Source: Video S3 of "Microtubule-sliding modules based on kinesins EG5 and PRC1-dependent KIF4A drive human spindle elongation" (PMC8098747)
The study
The authors ask which proteins produce the force that lengthens the mitotic spindle in anaphase in human cells. They remove or inhibit midzone proteins, alone and in combination, and film chromosome and spindle pole separation. PRC1 crosslinks antiparallel microtubules and recruits several motors; EG5 is a kinesin-5 motor.

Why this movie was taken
Companion movies used the DNA dye SiR-DNA; this one is a check without any dye. Live human RPE-1 cells carrying an inducible CRISPR PRC1 knockout are filmed in brightfield, so there is no fluorescent marker and contrast comes from the cell itself. Two panels: top, knockout not induced (control); bottom, PRC1 knockout induced with doxycycline plus EG5 inhibition by the drug STLC ("PRC1 KO + Eg5 inh."). One frame every 15 s; the printed clock runs from 0 to 465 s. Scale bar 1 µm. The caption does not explain the white arrowheads or say what event time 0 marks.

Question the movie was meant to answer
How do the chromosomes and the cell behave over time in each condition when no DNA dye is present?

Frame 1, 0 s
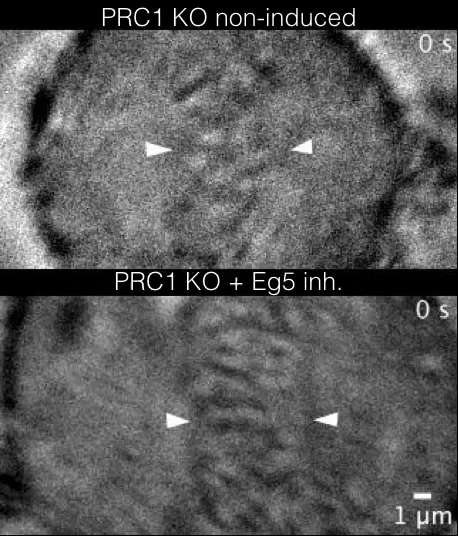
Each panel follows a living RPE-1 cell whose condensed chromosomes sit on a microtubule spindle, at or just after the start of segregation. From other work, cleavage of cohesin at anaphase onset frees the sister chromatids. Shortening kinetochore fibres draw them poleward (anaphase A) while the whole spindle lengthens (anaphase B). In the midzone, PRC1 crosslinks antiparallel microtubules and recruits motors such as KIF4A, and tetrameric EG5 can slide those microtubules apart. Losing both PRC1 and EG5 activity therefore tests whether midzone sliding drives the separation. Omitting SiR-DNA checks that the outcome does not depend on a dye bound to DNA.

At 0 s both cells still hold their chromosomes in one central band, visible because dense chromatin refracts light differently from cytoplasm. The treated cell shows rod-like streaks, probably chromosome arms, many lying roughly along the spindle axis; the control's are fainter and more oblique. I see no clear chromatin-free gap. The arrowheads, about 7 µm apart in each, probably mark the outer edges of the chromosome mass, so the cells start from similar widths. In the dye-labelled companion movie the control's plate is only about 4.4 µm wide at its 0 s and reaches 7 µm as sisters separate, so this control has probably just entered anaphase, though marker placement could exaggerate the width. The control's outline shows no furrow. Spindle microtubules and poles cannot be resolved here.

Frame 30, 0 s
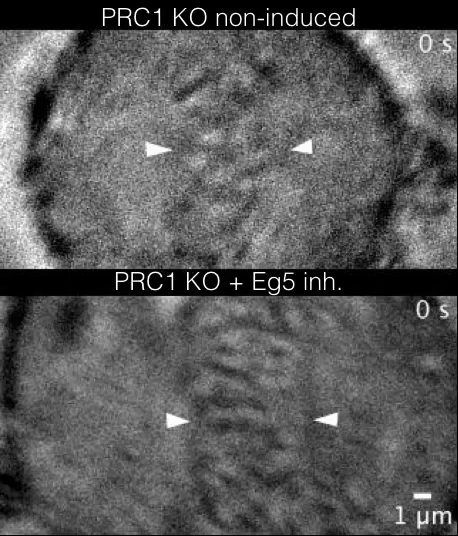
Neither cell has changed, because no biological time has passed: the printed clock still reads 0 s and the chromosomes, cytoplasm and cell edges match the previous frame down to the fine grain, so the movie is holding its opening image. A living mitotic cell filmed even one 15 s interval later would show displaced granules and slightly shifted chromosome arms.

The stillness therefore says nothing about force on the chromosomes. It should not be read as a metaphase pause in the control, nor as a stalled spindle in the cell lacking PRC1 and EG5 activity. Both cells remain at the shared starting point, with chromosomes in one central band and no clear gap between sister sets. The comparison of segregation begins only when the clock advances.

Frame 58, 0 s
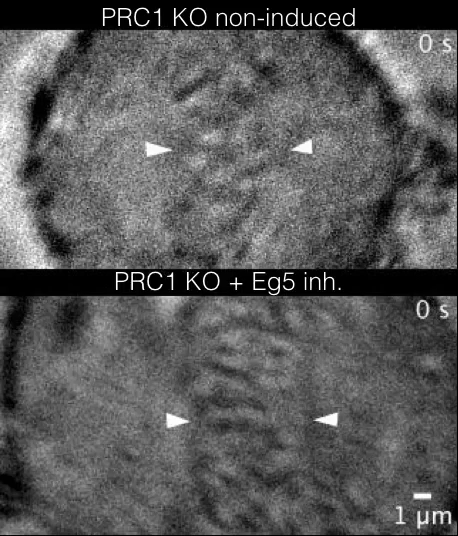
Neither cell has advanced: the clock still reads 0 s, and the chromosome arms, cytoplasm and cell margins are unchanged, so this is the same held opening image and no mitotic time has passed. Both cells keep their chromosomes in one central band, with no clear gap between sister sets and no furrow in the visible part of the control's outline. The hold therefore tells us nothing about whether the spindle can generate force with or without PRC1 and EG5 activity; that comparison still waits for the clock to move.

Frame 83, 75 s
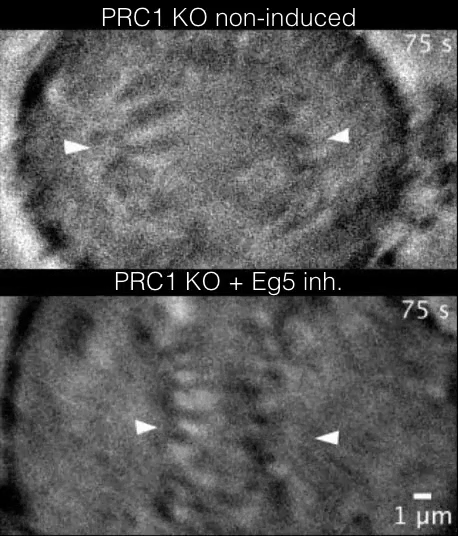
Both cells have now entered anaphase, but the control separates its sister chromosomes much faster. Its marked separation doubles from about 7 to 14 µm in 75 s, fastest between 30 and 45 s, and a broad, nearly chromatin-free midzone opens. Rod-like arms trail toward that midzone, as expected when kinetochores lead poleward and drag the arms.

The cell lacking PRC1 and EG5 activity also splits its chromosomes into two ragged rows, so its sisters have evidently let go of each other. Its marked distance grows only from about 7 to 9 µm, and streaks, probably trailing arms, still span much of the gap. This fits kinetochore-fibre shortening continuing while midzone sliding is weakened, although unseen poles prevent separating anaphase A from B.

The right arrowhead lies about 2 µm beyond the clearest chromatin in both cells, so the absolute distances are less certain than the difference between the cells. Neither visible outline shows a furrow.

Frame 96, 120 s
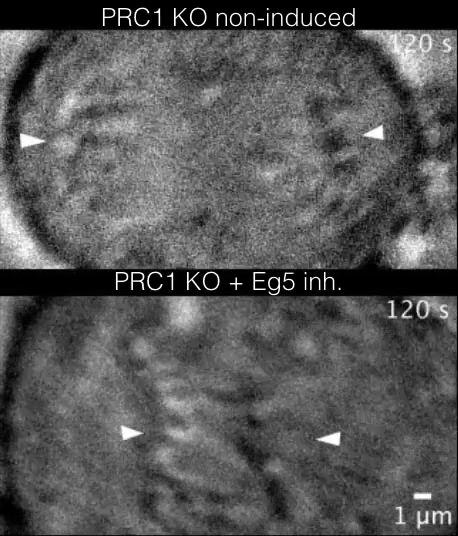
The control is still driving its sister chromosomes apart, almost certainly now by spindle elongation as well as poleward pulling. The marked separation grows steadily from about 14 to 19 µm in 45 s, longer than a whole metaphase spindle usually is in these cells, so the unseen poles have probably moved apart. Its long arms still trail toward a cleared midzone, as expected while force acts at the kinetochores. The cell also lengthens by about 1 µm, its two ends moving outward with the chromosomes; cortical relaxation at the poles could contribute.

The cell lacking PRC1 and EG5 activity advances far less, from about 9.5 to 10.3 µm. Its left row shifts slightly outward, the right row hardly moves, and streaks, probably arms, still cross parts of the gap. Residual kinetochore-fibre shortening could explain this small gain, with midzone sliding probably failing. The right arrowhead sits roughly 3 µm beyond the clearest chromatin, so the absolute distance is uncertain. Neither visible outline shows a furrow.

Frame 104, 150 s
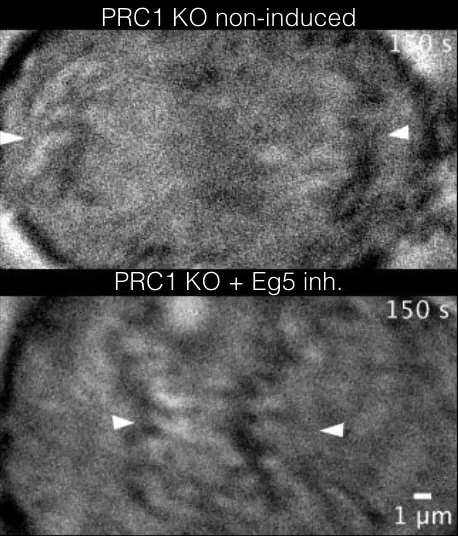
The control is still separating its chromosomes and deforming around them, probably because its spindle keeps lengthening. The marked distance grows from about 18.5 to 21 µm, close to 1.4 µm per 15 s and nearly as fast as over the previous 45 s, so segregation is not clearly slowing yet. The left set's arms now curve into an arc under the cortex and the right set has drawn into a tighter band, as sisters do late in anaphase. The right marker runs about 1.5 µm ahead of that band, so the chromatin itself is somewhat less far apart. The left end bulges out of view while its flanks barely move; polar cortical relaxation or cytoplasmic pressure could help push it out.

The cell lacking PRC1 and EG5 activity stays near 10.3 µm, then reaches only about 11 µm, within placement uncertainty. Its rows now bow toward each other at their middles, with outer chromosomes lying farther poleward. Perhaps they are wrapping around poles that stay close together, but unseen poles leave this a guess.

The equatorial edges lie outside the crop, so the absence of a visible furrow is uninformative.

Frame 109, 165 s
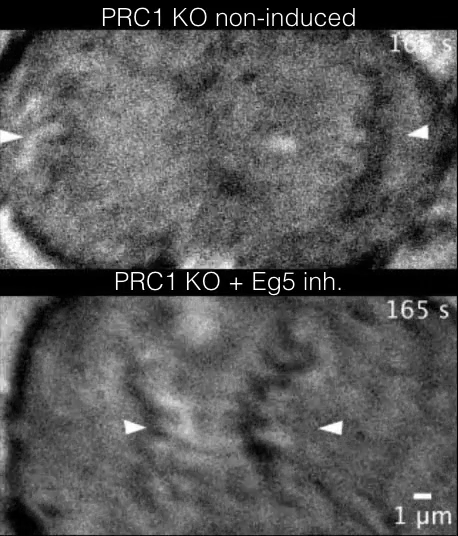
The control cell has started cytokinesis while still separating its chromosomes. Bright medium now indents its lower flank about midway between the two sets, while the neighbouring edges barely move, so this is probably a cleavage furrow rather than drift. In animal cells, spindle signals activate RhoA and an actomyosin ring contracts at the equator; neither is visible here. The marked distance gains about 1 µm, to roughly 23 µm. Nearly all of this comes from the right set, which follows the outward-moving right end of the cell, consistent with continued spindle elongation or polar expansion.

The cell lacking PRC1 and EG5 activity makes no further headway. Its marked distance falls from about 11 to 10.3 µm, so the last small gain was not sustained. The left row, the nearby bright body and the left cortex all shift inward, suggesting cell deformation or partial drift rather than true spindle shortening. The right row stays in place; its crisper, folded outline may be a focus change.

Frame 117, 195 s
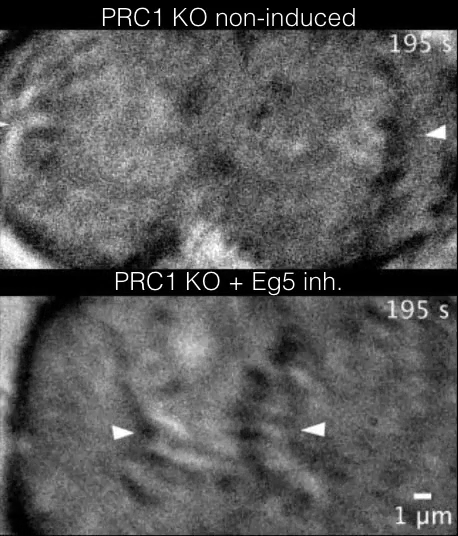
The control cell is now cleaving while its chromosome sets still move apart, so segregation and cytokinesis overlap. Medium pushes about 2 µm deeper into its lower flank, roughly midway between the sets. That steady ingression supports the earlier furrow reading and probably reflects actomyosin ring contraction. The marked separation rises from about 22 to 24 µm, near 1 µm per 15 s, about half the fastest rate in early anaphase. The right set advances with its end of the cell by about 1 µm, though its marker sits nearly 2 µm ahead of the chromatin. In other RPE-1 cells, chromosomes keep separating slowly after the furrow starts while spindle length no longer changes [PMC8500333], so this late gain need not mean the spindle is still elongating.

The cell lacking PRC1 and EG5 activity remains stalled near 10 µm. Its right marker moves inward by about 1 µm although the right chromosome row hardly shifts, so this looks like marker placement rather than the sets collapsing together. Arm-like streaks from the left row still reach toward the right row. The sisters have probably run out of poleward pull, without enough spindle elongation to clear the midzone between them. Arms lagging or entangled there could add resistance.

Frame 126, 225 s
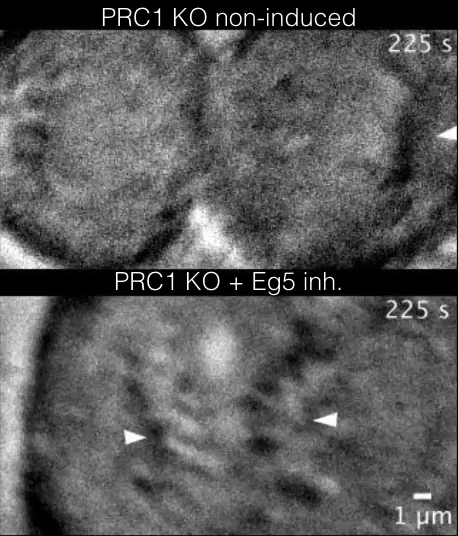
The control cell is now pinching from both sides, as expected if a contractile actomyosin ring encircles its equator. Medium enters the upper flank, level with the lower cleft, which sharpens and reaches about 1 µm deeper; the visible clefts are roughly 9 µm apart. This confirms the furrow reading. Chromosome segregation is slowing: the right set moves outward by only about 1 µm in 30 s, while the left set stays close to its end of the cell. The left marker has left the view, so total separation can no longer be read from the markers.

The cell lacking PRC1 and EG5 activity remains stalled near 10 µm. Both markers, the left cortex and the bright body shift the same way, so this is mostly whole-cell drift or deformation, not segregation. The rows still bow toward each other, more clearly on the right, with outer chromosomes farther poleward. That fits chromosomes gathered around poles that stay close together, though the poles remain unseen. Its equatorial flanks are outside the crop, so cleavage cannot be judged.

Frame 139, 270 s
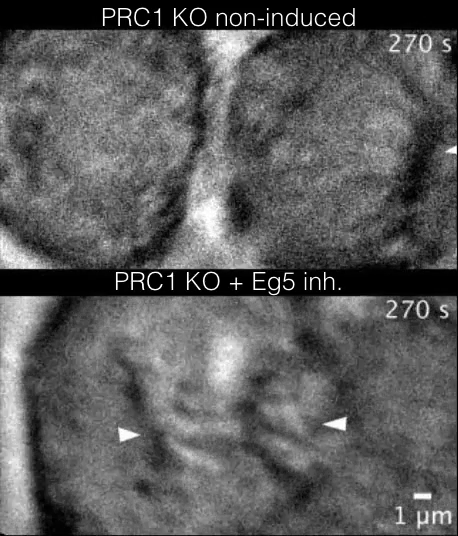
The control cell has nearly finished cleaving its cytoplasm. The two clefts deepen toward each other until, between 255 and 270 s, a continuous light strip runs between two rounded daughters, as expected from actomyosin ring closure. This is probably not abscission: in other human cells, a thin bridge of compacted, PRC1-rich midzone microtubules persists long afterwards, and it could be unresolved here. The right chromosome set still moves outward by about 1 µm in 45 s, so segregation has become slow.

In the cell lacking PRC1 and EG5 activity, the markers creep apart from about 9.7 to 10.5 µm, but the facing edges of the chromosome rows do not separate. Streaks, probably arms, still cross between them. Each row now looks more continuous, perhaps because neighbouring chromosomes are clustering as in normal late anaphase, though focus may contribute. The right row bends more sharply around a chromatin-poor area on its poleward side, strengthening the guess that a nearby pole lies there.

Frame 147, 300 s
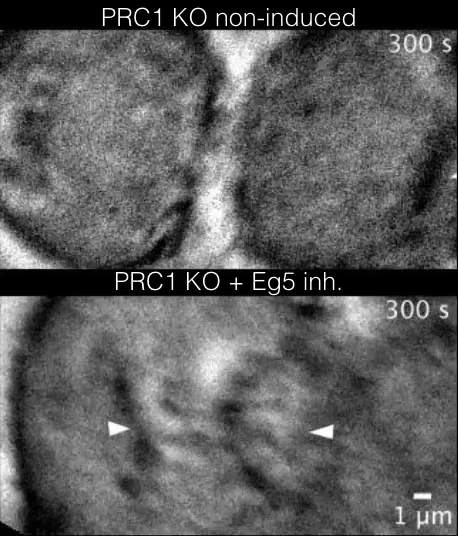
The control cell is now separating as two daughters while its chromosomes make almost no further progress. The light gap widens at both ends as the daughters round away from each other, probably through cortical tension acting after ring closure. Partway along it, a greyer patch remains between the facing edges. This could be the intercellular bridge, so the gap may not be continuous as I described it earlier, though focus could produce the same look. The right chromosome band moves sideways along the cortex and perhaps half a micrometre outward, which could be daughter rotation as easily as residual spindle elongation.

The cell lacking PRC1 and EG5 activity stays stalled at about 10.5 µm. Both rows, both markers, the bright body and the left cortex shift together by roughly 0.5–1 µm without segregating; the imaged field itself also shifts, so this common movement need not come from the cell. Streaks, probably arms, still cross between the rows, and the right row keeps its arc around the chromatin-poor area, as expected if a pole sits close behind it.

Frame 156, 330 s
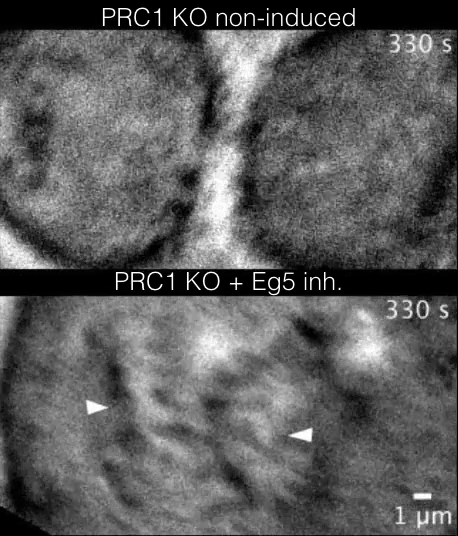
The control daughters stay joined by what now looks more convincingly like an intercellular bridge. The grey patch persists at the same level of the cleft for a further 30 s, with denser spots where it meets the facing edges and medium opening above and below it. This supports bridge over focus, but midzone microtubules cannot be seen, and abscission normally comes much later in human cells. The right chromosome band shifts only about half a micrometre toward the outer cortex while the left set gains nothing outward, so segregation is essentially over.

The cell lacking PRC1 and EG5 activity still does not segregate. Its markers remain about 10.5–11 µm apart, and streaks, probably arms, still cross between the rows. Both rows shift about 1 µm with the left cortex, and the left row also tilts one way while bodies beyond the right row move the other. The imaged field is still shifting but keeps its angle, so the common shift is ambiguous whereas the opposed movements suggest real cell rotation or deformation, not spindle elongation. Its equator remains only partly visible, so cytokinesis cannot be judged.

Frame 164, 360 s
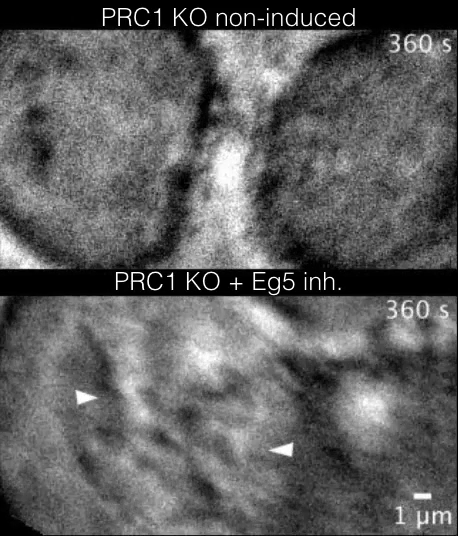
The control daughters keep drawing apart on their bridge. Their facing edges go from roughly 2 to 4 µm apart beside it, mostly in the last 15 s and mainly as the right daughter's edge recedes, while a grey, granular strand still spans the cleft. Cortical rounding probably drives this, since the left chromosome set gains nothing outward. The right set has almost left view.

The cell lacking PRC1 and EG5 activity turns without segregating: its marked axis tilts about 8° more, yet the separation stays near 10.5 µm and probable arms still cross between the rows. The left row shifts outward with its cortex, and the bright body beyond the right row moves about 3 µm, far more than the chromosomes, so the cell is deforming as well as rotating. A notched, light border now enters one flank, just beyond the right row rather than between the rows. It could be a misplaced furrow, with both sets on one side, or merely a boundary with a neighbour.

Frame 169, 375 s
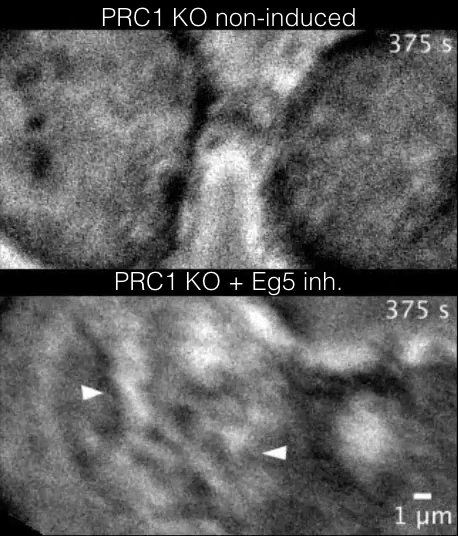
The control daughters remain tethered as their cortices pull away from the cleft, and the tether is now clearer. Medium forms a rounded arch beneath the granular strand and opens above it, outlining a bridge roughly 2 µm thick that flares into both daughters. Medium on both sides of a persistent strand makes an intercellular bridge much more convincing than a focus effect. The edges separate mainly above the bridge, by up to about 1 µm, probably through continued rounding. The left chromosome set gains nothing outward.

The cell lacking PRC1 and EG5 activity keeps turning without segregating. Its marked axis tilts about 4° more and the separation reads near 10 µm, within placement error, while probable arms still cross between the rows. Beyond the right row, the flank border moves inward by about 0.7 µm along a broad stretch, and the bright body shifts about 1 µm the same way, while the notch hardly deepens. That favours cell deformation or a neighbour's boundary over the misplaced furrow I raised earlier, without excluding it.

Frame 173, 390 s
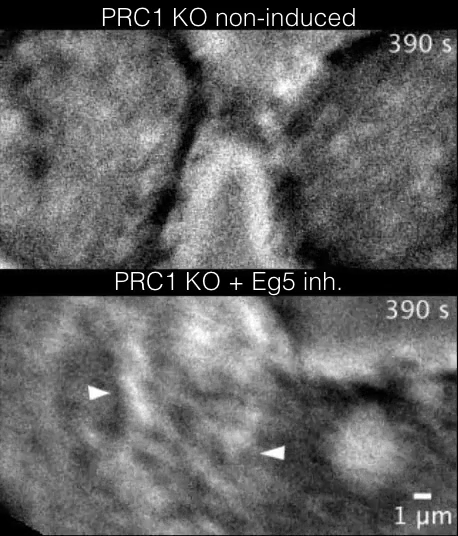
The control daughters keep rounding away from each other while the bridge still holds them together. Below the bridge, both facing cortices recede, so the cleft there widens by roughly 1 to 1.5 µm in 15 s. Earlier the right edge did most of the moving; now the left daughter's edge also retreats and smooths into a more continuous curve, as expected if cortical tension rounds both cells. The granular strand still crosses the cleft at similar thickness, so I see no abscission. The left chromosome set stays in place, so this is movement of the cell surfaces rather than further segregation.

The cell lacking PRC1 and EG5 activity still does not segregate, and its turning has nearly paused. Its markers read just under 10 µm apart, within placement error, and probable arms still cross between the rows. The notch and the flank border beside it press inward by up to about 1 µm, and the bright body shifts the same way. That again favours deformation or a neighbour's boundary over a furrow, since no cleft forms between the rows.

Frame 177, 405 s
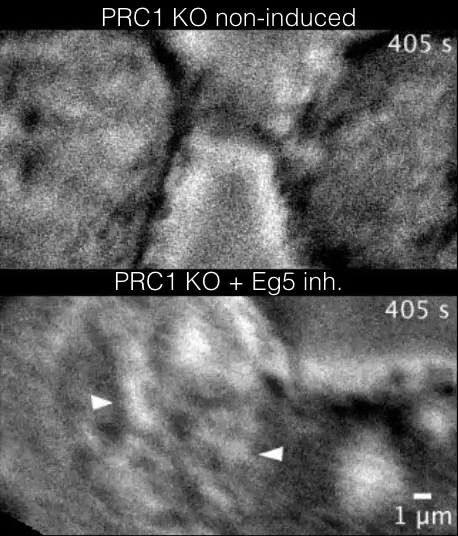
The control daughters are stretching the bridge between them as they round and move apart. The left daughter's cortex recedes by nearly 1 µm, the right daughter's by about half as much, and the rounded arch beneath the strand flattens into a broad roof. The strand therefore looks about 1 µm longer but still spans the cleft, so I see no abscission. Cortical tension, perhaps with daughters pulling on their attachments, probably drives this. Dark bodies in the left chromosome region shift outward by less than half a micrometre along with that cell, so this is not renewed spindle elongation.

The cell lacking PRC1 and EG5 activity remains stalled: its markers read 9.3 to 9.7 µm apart, within placement error, and its turning reverses slightly. The border beyond the right row presses in by nearly 1 µm, while the bright bodies beneath it shift almost 2 µm the same way. The notch sharpens and deepens, but still beside the right row. That keeps a misplaced furrow possible, although broad deformation explains more of the movement.

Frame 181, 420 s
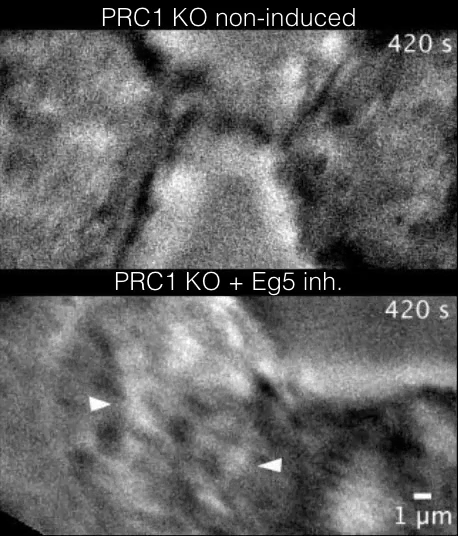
The control daughters keep moving apart, and their bridge is stretching and perhaps thinning. Both facing cortices below it recede by about 1 µm, and the left daughter's edge above it retreats by a similar amount. The left daughter now tapers into the bridge, whose lower margin stands out as a dark band roughly 1 µm thick. Its upper margin is vague, so narrowing from the earlier 2 µm could partly be focus. The strand still spans the cleft, so I see no abscission. Tapering suggests the daughters now pull on the bridge as well as round; in other human cells, respreading daughters put a new bridge under tension [PMC9730121]. No chromosome movement can be followed.

The cell lacking PRC1 and EG5 activity still does not segregate: its markers stay about 9.5 µm apart and probable arms cross between the rows. Its marked axis tilts about 3–4° more, undoing the slight reversal. Beyond the right row, the border presses in by roughly 0.5–1 µm while the bright body shifts nearly 2 µm the same way. Deformation therefore still explains more than a misplaced furrow, and no cleft forms between the rows.

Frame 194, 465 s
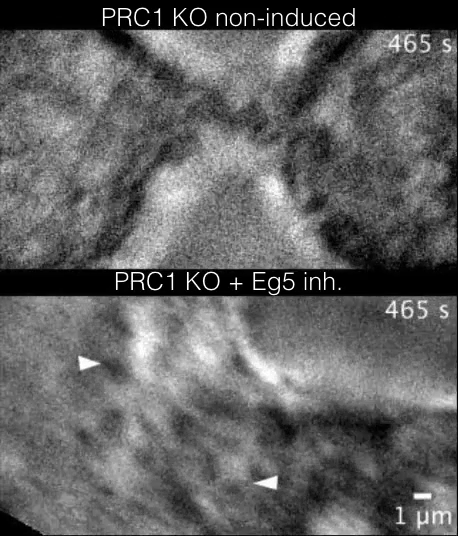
The control ends the movie as two daughters still joined by a narrow bridge, with no visible abscission. The cleft below the bridge widens by only about another 1.3 µm over 45 s, slower than in the preceding steps. The flanks now run nearly straight into the strand, more as if the daughters pull on the bridge than merely round up. By 465 s medium forms a sharp V above the strand as well as an arch below, and the narrowest part looks roughly 1.5 µm thick, so the thinning suspected earlier is better supported. A small dense spot persists in the strand from 435 s, nearer the right daughter; it could be a forming midbody, but a granule would look the same.

The cell lacking PRC1 and EG5 activity ends without clear further segregation. Its markers go from about 9.5 to 11.5 µm apart and the axis tilts about 15°, mostly by 435 s, but the left marker slides farther along its row than the chromosomes move, and the right row stays nearly in place. Probable arms still lie between the rows. The flank border beyond the right row presses in about 1 µm and the notch broadens into a smooth corner, favouring deformation over a furrow. Separation without a widening, cleared midzone fits failed midzone sliding, though unseen poles leave that inferred.

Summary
In anaphase, sister chromosomes part as kinetochore fibres shorten and the spindle lengthens. From other work, PRC1 crosslinks midzone microtubules and EG5 can slide them apart. Both cells start with one central chromosome band, marked about 7 µm wide. By 75 s the control's marked separation doubles to about 14 µm, with a cleared midzone. It reaches about 18.5 µm at 120 s and 24 µm at 195 s, fastest at 30–45 s and slowing only gently; the right marker runs 1.5–2 µm ahead of the chromatin, so true distances are somewhat shorter. They still almost certainly require spindle elongation, although the poles are unseen. A cleavage furrow appears at 165 s, while chromosomes still move, and two daughters are outlined by 270 s. A bridge joins them, convincing by 375 s and narrower at 465 s, without visible abscission.

The cell lacking PRC1 and EG5 activity also separates its sisters, reaching about 10 µm by 120 s. It then stalls at roughly 9–11.5 µm, with probable chromosome arms crossing the gap. It turns and deforms, but no cleft forms between the rows.

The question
The movie answers largely yes for chromosomes. Without DNA dye, the control segregates widely and cleaves, whereas the cell lacking PRC1 and EG5 activity begins segregation and then stalls. The 0 and 120 s frames show the divergence, 270 s shows control cleavage beside the stalled rows, and 375–465 s show the stall persisting. SiR-DNA therefore cannot be what causes the arrest in this cell. The dye-labelled companion agrees: its treated chromosome mass spreads from about 7 to 9.5 µm by 150 s and goes no farther. The result fits failed midzone sliding, but unseen poles prevent anaphase A and B from being separated here. In a companion with labelled centrosomes, PRC1 depletion plus EG5 inhibition leaves the poles about 9.5–11.5 µm apart while kinetochores split, whereas either treatment alone lets them part widely. This movie has one cell per condition and no single-perturbation panels, and PRC1 loss is inferred because about 10% of induced cells keep normal PRC1 signal. Cytokinesis in the treated cell remains unclear because its equator is only partly visible.

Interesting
1. The treated cell's marked axis turns by roughly 40° between 270 and 465 s with little lengthening. Cortical pulling on astral microtubules might still turn a short spindle, or the whole cell might rotate. The imaged field shifts around 285–345 s but does not visibly rotate, so some turning is real; its cause is not known, and marker placement adds error, most of all after 420 s. Labelling centrosomes and membrane, then inhibiting dynein, would test this.

2. The treated cell's right row curves around a chromatin-poor area by 270 s. Chromosomes may be gathering around a pole that stays close, with anaphase A largely spent; the companion's short-lying poles support this. My confidence is moderate, since focus could contribute. Labelling centrin and CENP-A in the same brightfield cell would measure pole–pole and pole–kinetochore distances.

3. A notch forms in the treated cell's border beside the right row from about 345–360 s, then broadens into a corner by 465 s. It could be a misplaced furrow, since PRC1 loss might disturb equatorial signalling, but deformation or a neighbour's boundary seems likelier. Confidence is low. Imaging active RhoA, anillin and membrane across the whole cell for longer would decide.

